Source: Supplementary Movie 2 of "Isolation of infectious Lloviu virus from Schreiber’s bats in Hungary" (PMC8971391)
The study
The authors survey Schreiber's bats (Miniopterus schreibersii) and their ectoparasites at a roost in Hungary for Lloviu virus (LLOV), a filovirus, using serology, RT-PCR and sequencing. They also test LLOV in cultured bat, monkey and human cells.

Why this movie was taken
It is part of the cell culture tests of the virus. It shows Vero E6 cells (African green monkey kidney, an adherent line) after inoculation with LLOV, filmed with a CytoSMART live cell imaging system. A companion movie shows a bat kidney cell line. The image is greyscale transmitted light, with no fluorescent marker or stain, so only cell shape, contrast and coverage of the surface can be read. There is a single field of view, with black side bars that are not part of the image, and no uninfected control panel. No clock or scale bar is visible in the frames supplied; the frame interval, total duration and virus dose for this movie are not stated. The file has 342 frames, of which about 114 are distinct, so many frames are repeats.

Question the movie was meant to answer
Does the appearance of the Vero E6 cell layer change over time after LLOV is added, and if so, how?

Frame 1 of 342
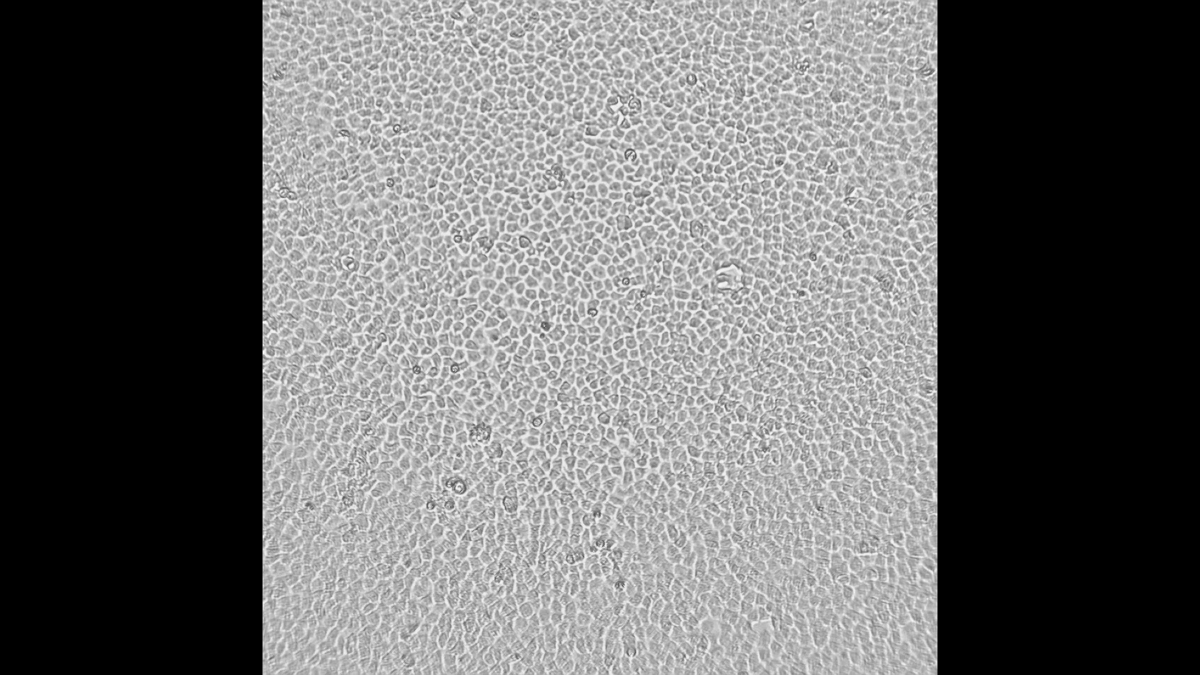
Vero E6 cells are kidney epithelial cells that grow as a flat sheet, held to the plastic by integrin-based adhesions and to each other by junctions, and they largely stop dividing once crowded. They cannot make type I interferon because the genes are deleted, so an infected cell cannot use that signal to warn its neighbours, which makes the line permissive to many viruses. From work on filoviruses, including LLOV glycoprotein, the virus is taken up into endosomes, where proteases trim the glycoprotein so that it can bind NPC1 and fuse. The genome is then copied in the cytoplasm and new virions bud from the plasma membrane. The experiment asks whether this burden eventually disturbs the sheet, as cell rounding, detachment or loss of coverage.

At the start the monolayer is confluent and looks healthy: tightly packed polygonal cells form a cobblestone pattern with continuous borders, and only a couple of small gaps interrupt it. The scattered round, refractile cells, single or in small clusters, could be dividing, dying or loosely attached cells, and a crowded culture normally has some. Nothing here indicates infection. Early replication would be invisible without a label, so this frame serves as the culture's own baseline, especially as no uninfected control is shown.

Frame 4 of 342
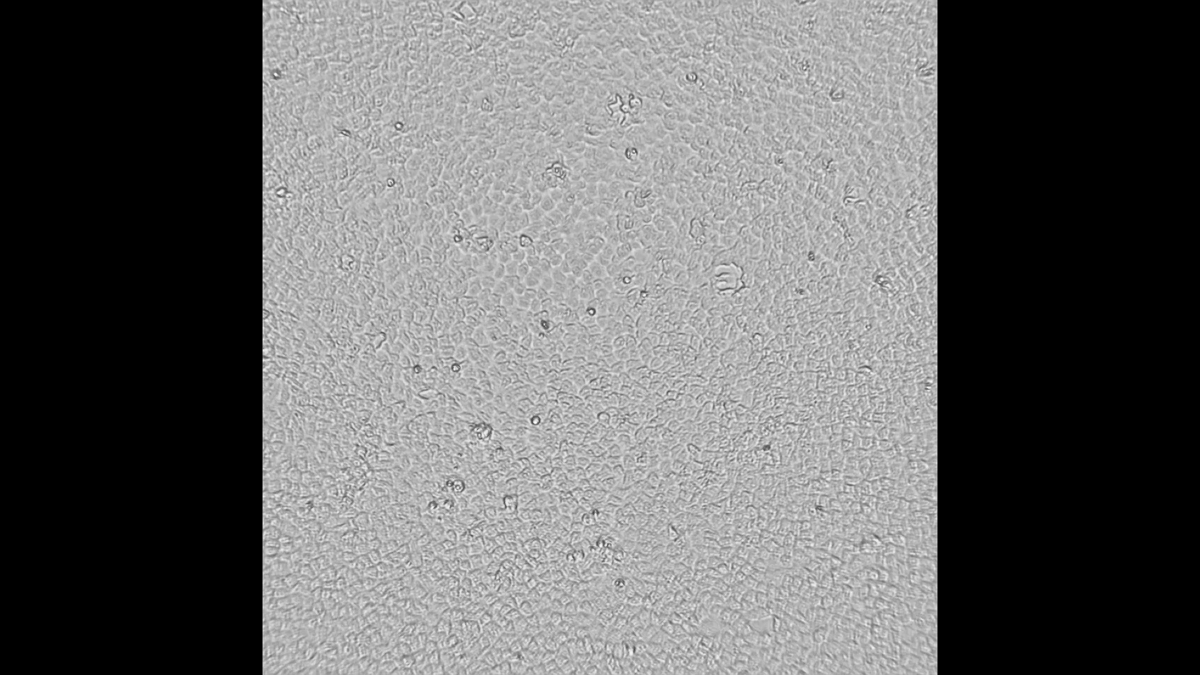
The monolayer most likely stayed intact, with its cells still attached and in place. The bright borders that made the cobblestone pattern faded across the whole sheet in what is probably one recording step, yet the small gaps keep their positions and general shape, and most of the round cells have barely moved. Virus damage would be expected to begin in scattered infected cells, with rounding, retraction and widening gaps, and none of that is seen here.

A focal shift is the simplest explanation, since unstained cells show contrast only through how their thickness bends light. The cells could also have relaxed and flattened as the culture warmed after handling, which would lower the height difference at their edges; this movie cannot separate the two.

The first frame's crisp borders are therefore a weak baseline for junction integrity. Coverage, gap size and the number of rounded cells are safer measures of any later virus effect.

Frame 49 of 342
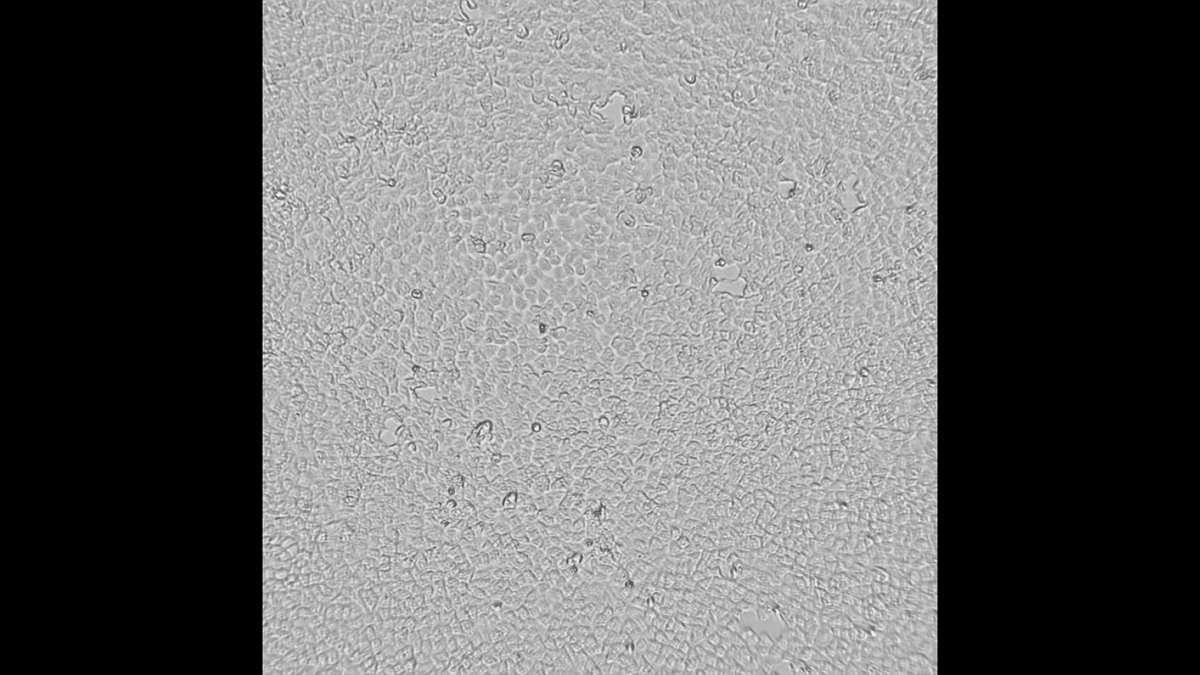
The sheet is starting to lose its seal in a few scattered places, while most cells stay attached and tightly packed. The two older gaps have opened into clearer bare patches, and of the cell processes that crossed one of them only a thin thread at its waist remains. Further gaps widened one after another: two on one side of the sheet and one near its edge came first, some of them from slits already faintly visible at the start, then two on the opposite side. Most have persisted, but one of the early pair narrowed to a slit midway before reopening, so its bordering cells could still move in.

The curved, scalloped rims suggest that neighbouring cells are pulling back under actomyosin tension where adhesion has failed, or where a cell was lost. Rounded cells have not clearly multiplied, so retraction seems to outpace visible death.

Scattered, mostly persistent openings would fit early LLOV damage; in other work, high levels of Ebola glycoprotein weaken adhesion, and the glycoprotein sterically masks surface integrins (PMC2936550). Tension or cell turnover in an overcrowded culture could look the same, and without an uninfected control the cause stays open.

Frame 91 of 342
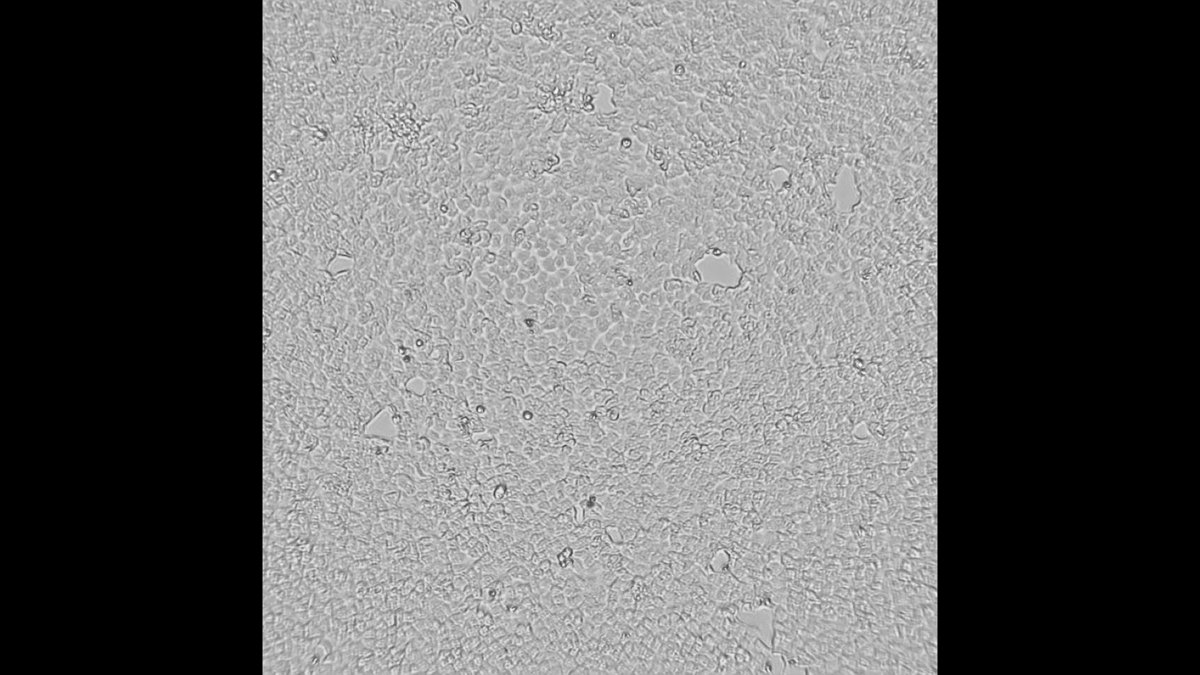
The sheet is now failing in two ways: bare patches are growing under tension, and cells are rounding up in local groups. Two small adjoining openings merged early once the strip between them gave way, and the resulting gap widened steadily into a triangle. Several other gaps enlarged, and new ones opened on both sides. Many rims changed from scalloped to smooth and taut, as expected if the bordering cells are pulling together, perhaps through a shared actomyosin cable. In healthy epithelia such a cable often helps close a hole; here most holes stay open, although the uppermost gap narrowed.

Beside that narrowing gap, a cluster of small, refractile, bead-like cells appeared late; a larger one had been building since early in the interval. My earlier view that retraction outpaces rounding no longer holds in these spots. Clustered rounding would fit LLOV passing between neighbours, but blebbing, local death or cells contracting into a heap could look similar. Most of the sheet remains confluent.

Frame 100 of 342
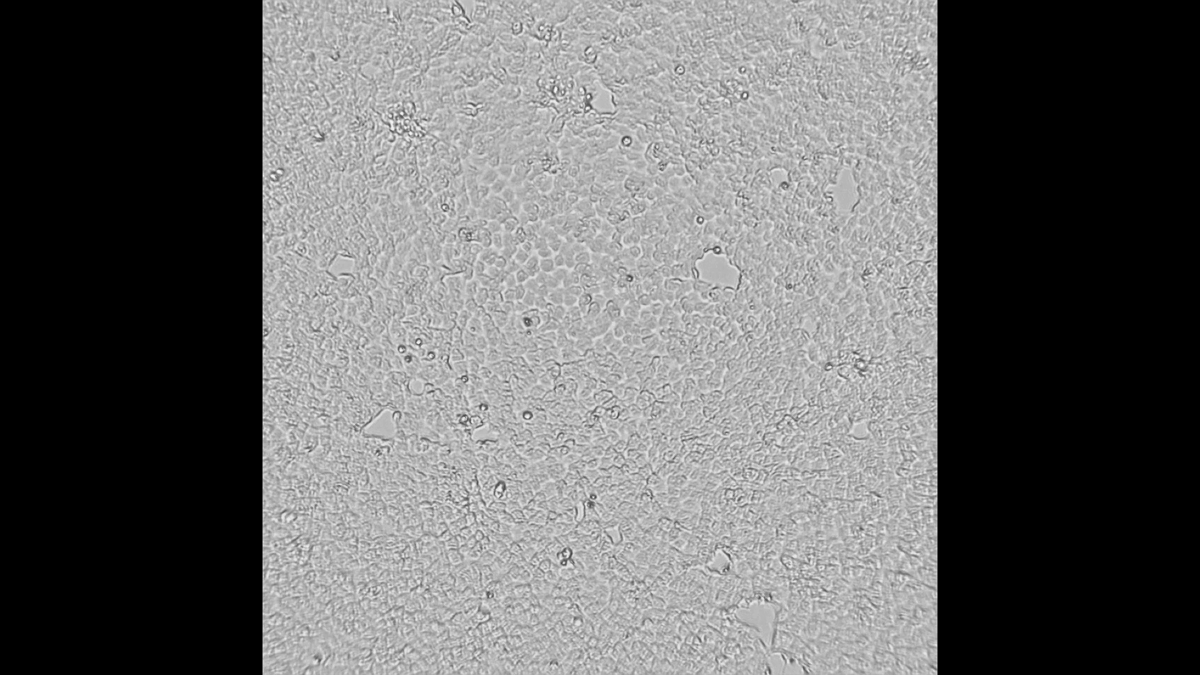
The sheet is still under strain, and over this short interval rounding advances at several sites while most gaps hold steady. The triangular gap and the large central one keep their size and shape. A slit near the triangle has opened a little, and the lowest gap is the exception: it widens by about 40%, mainly as its upper rim draws back. Holes that neither close nor tear quickly suggest that rim tension is roughly balanced by the adhesion that remains; at the lowest gap that balance has tipped toward retraction.

Across the sheet from the triangle, a single round cell has become a small knot of bead-like bodies, and a few isolated round cells have appeared elsewhere. The largest older cluster has drawn into a tighter heap, which supports local contraction there, though blebbing or dying cells could contribute. New foci at separate sites would fit infected cells reaching a late stage at different times, but scattered death in an overcrowded culture would look similar.

Central cell borders look sharper, but slight refocusing could explain that. Most cells remain attached.

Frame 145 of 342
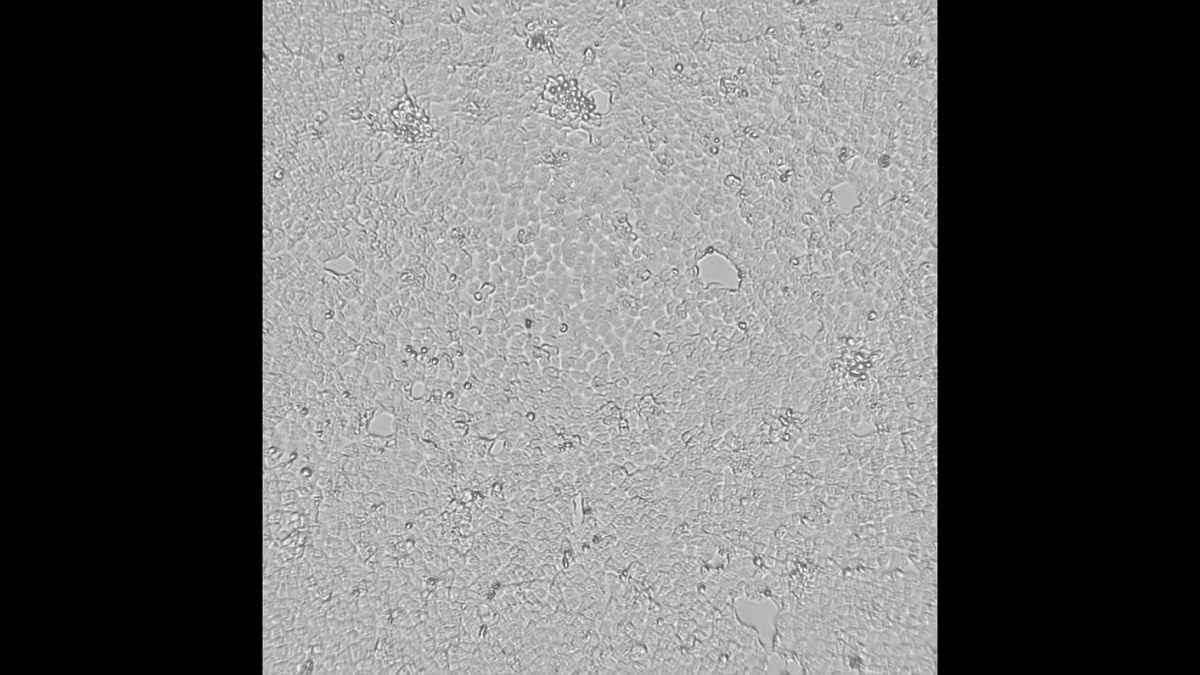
The sheet is now following two opposite courses: damage is concentrating in growing foci, while intact cells reseal several holes. The cluster beside the uppermost gap has become a packed heap of refractile, bead-like cells. The small knot across the sheet from the triangle has built up steadily, and another heap formed above the first midway through. The oldest cluster first spread, then tightened and gained a radial spike, as if contracting cells were pulling on attached neighbours.

Meanwhile two smaller gaps closed, the tall one shortened and rounded, and the triangle shrank by about a quarter. The bordering cells can evidently still crawl or draw in a rim cable, so my reading of a sheet progressively failing through its gaps was too strong. Sealing is not uniform, however: the large central hole changes little, and the lowest gap goes on widening, by roughly 40%.

Local, staggered foci and more scattered round cells fit spreading LLOV damage better than uniform tension does, but overcrowding with piling and death remains possible.

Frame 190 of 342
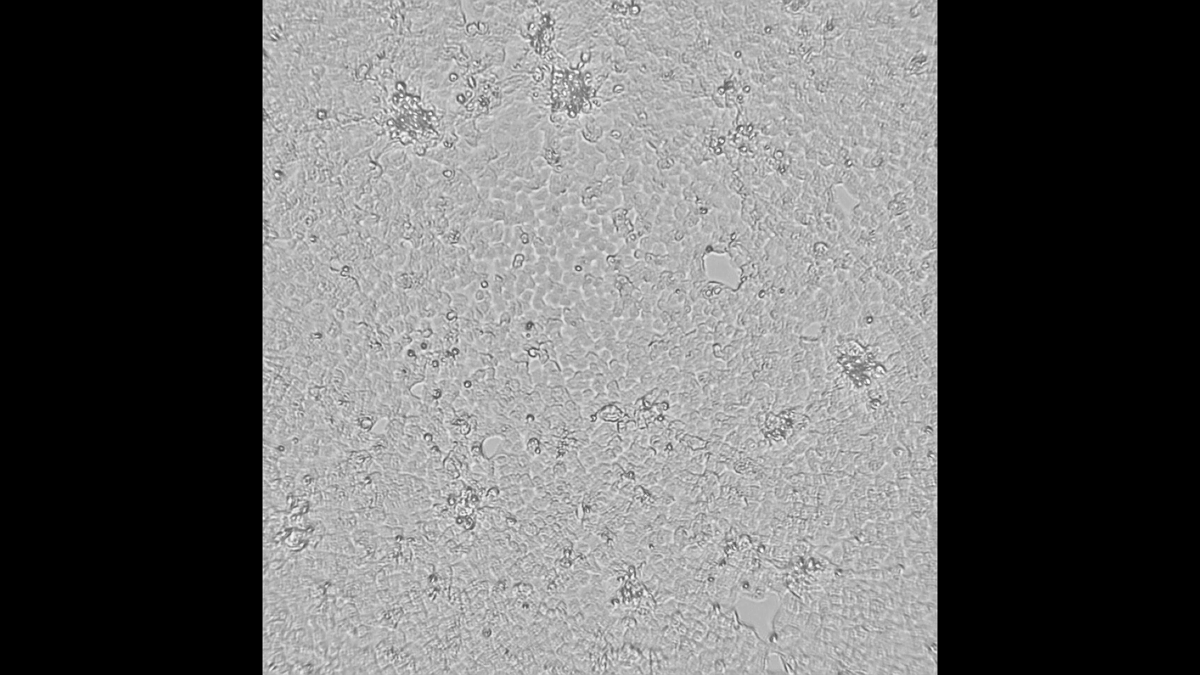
Vero E6 cells are now gathering into refractile heaps at many separate sites, while the sheet between them mostly stays sealed. The established heaps tightened, and the two uppermost became linked by taut strands midway through, as expected if contracting cells pull on neighbours still attached to them. A fresh knot formed between the older heaps, and others built up gradually on both sides and lower in the sheet, so onset remains staggered.

The uppermost gap disappeared early, either closed by crawling cells or covered by the adjacent heap; another near the edge sealed late. The large central hole narrowed slightly, but one slit opened into a rounded hole. Gap area is therefore a poor measure of damage here.

The heaps leave no bare clearings, so their cells are probably contracting and piling up more than detaching. Spread of LLOV to new foci would explain their growing number, but without viral staining or a control, overcrowding with local cell death remains possible.

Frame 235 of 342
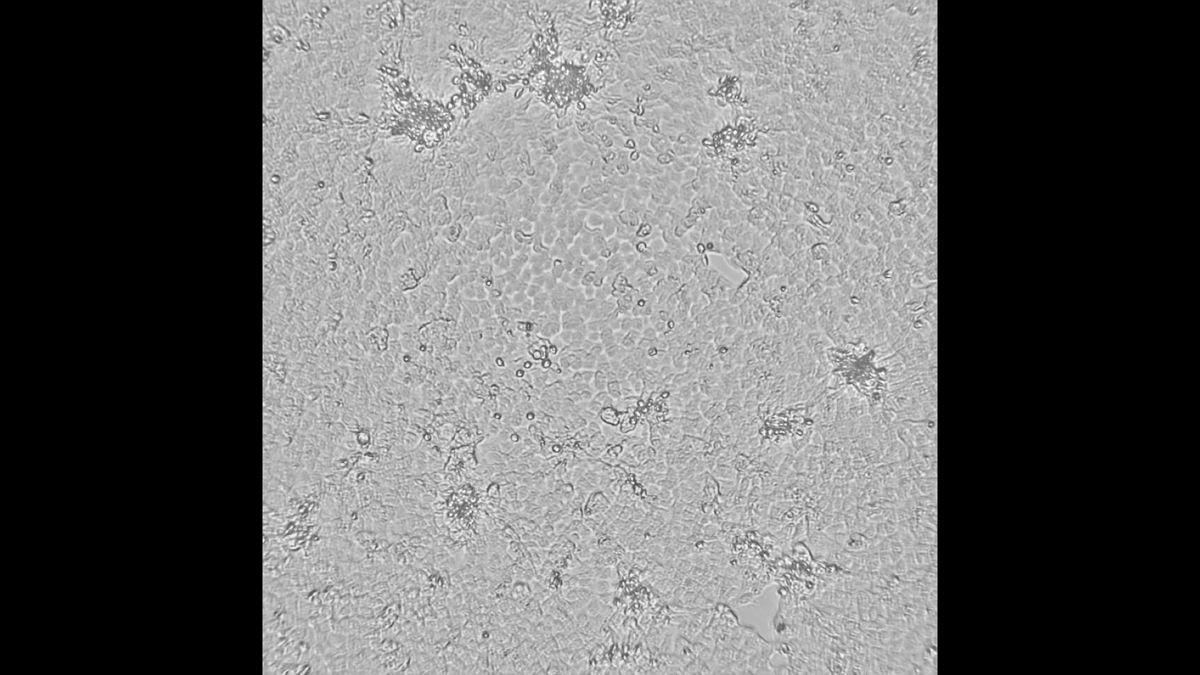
Existing foci are now consolidating more than new ones are appearing, as rounded Vero E6 cells pull together and neighbouring heaps join. The knot between the two large upper heaps filled in steadily. By the middle of the interval round cells joined it to the left heap while only a taut strand joined it to the right one; round cells studded that strand late, completing an arc. Two loose groups on the other side drew into compact heaps, while the spiky heap below them darkened and extended more radial strands. This fits contracting cells dragging on attached neighbours; a strand that comes first and cells that line it afterwards suggest tension laid the path, although cells rounding in place could also fill the link.

The surrounding sheet can still move and seal: the gap near the edge and the small rounded hole closed, and the central hole narrowed to a slanted slit. Only the lowest gap changed little. The central cobblestone persists, so damage remains patchy.

Enlargement outward from foci would fit local LLOV spread, but mechanical gathering of crowded or dying cells could produce the same pattern.

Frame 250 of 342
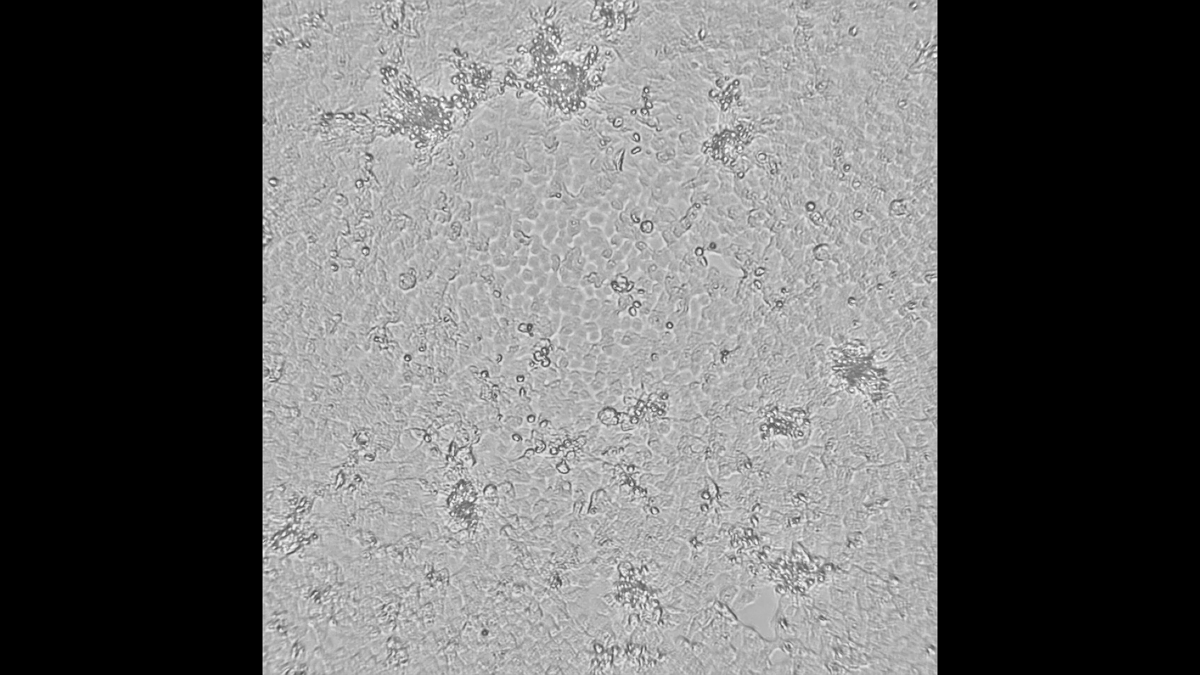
Rounding is now reaching into the central cobblestone, the part of the sheet that had held out longest. From the middle of the interval, two small groups of refractile Vero E6 cells build up there, and a short chain of beads thickens between the large upper heaps and the pair across from them. These cells were part of, or lay on, intact sheet, so the change is more than old heaps drawing together.

The established heaps mostly hold their positions. The left upper heap gains a distinct string of rounded cells running outward, and a lower heap elongates as cells gather above it. Strings like these could be cells rounding in sequence or being dragged along lines of tension.

The sheet can still seal: the central slit shrinks further, while the lowest gap persists. A dark round cell on that gap's rim changes midway into a smaller, elongated streaked body that stays in place, probably by collapsing or partly spreading rather than drifting off.

New small foci among flat neighbours fit LLOV reaching late stages in more cells, but death and extrusion in an overcrowded layer would look similar.

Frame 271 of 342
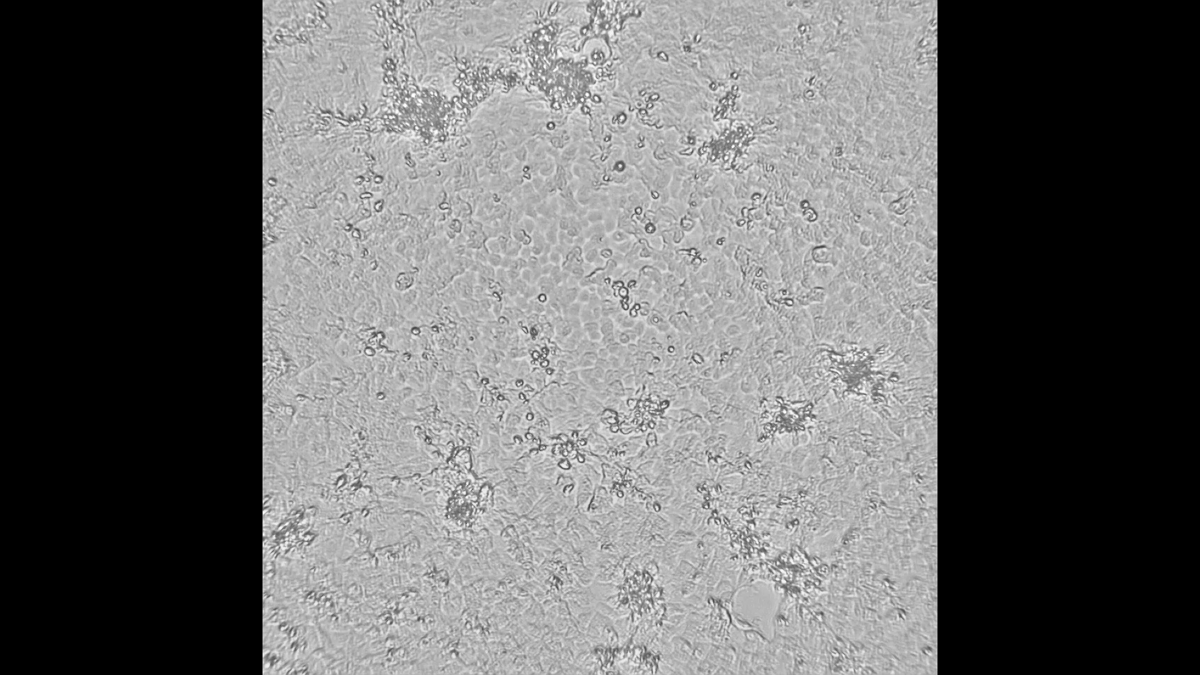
Rounding is spreading through the flat sheet while the established heaps stay anchored and knit together. One spindle-shaped Vero E6 cell below the upper heaps broadens, then rounds up late over a few recording steps, as expected when adhesions release and cortical tension takes over. Beaded cells join the left upper heap to the group above it, and others fill a line toward the heap beside the lowest gap. Small clusters in the central cobblestone gain cells, as does one to its left.

The central slit closes, but the lowest gap grows by about a fifth. Its upper rim arches outward, suggesting rim tension now shapes it, while its narrow tail remains; near the end an elongated cell lies along its lower rim. A round, clear-centred structure appears midway beside the right upper heap; it could be a new hole or a swollen, fluid-filled cell.

Some isolated round cells in the cobblestone come and go, so mitosis or drifting cells inflate any count. Persistent, growing clusters are better evidence of damage. They fit LLOV spread, though crowding-related death remains possible.

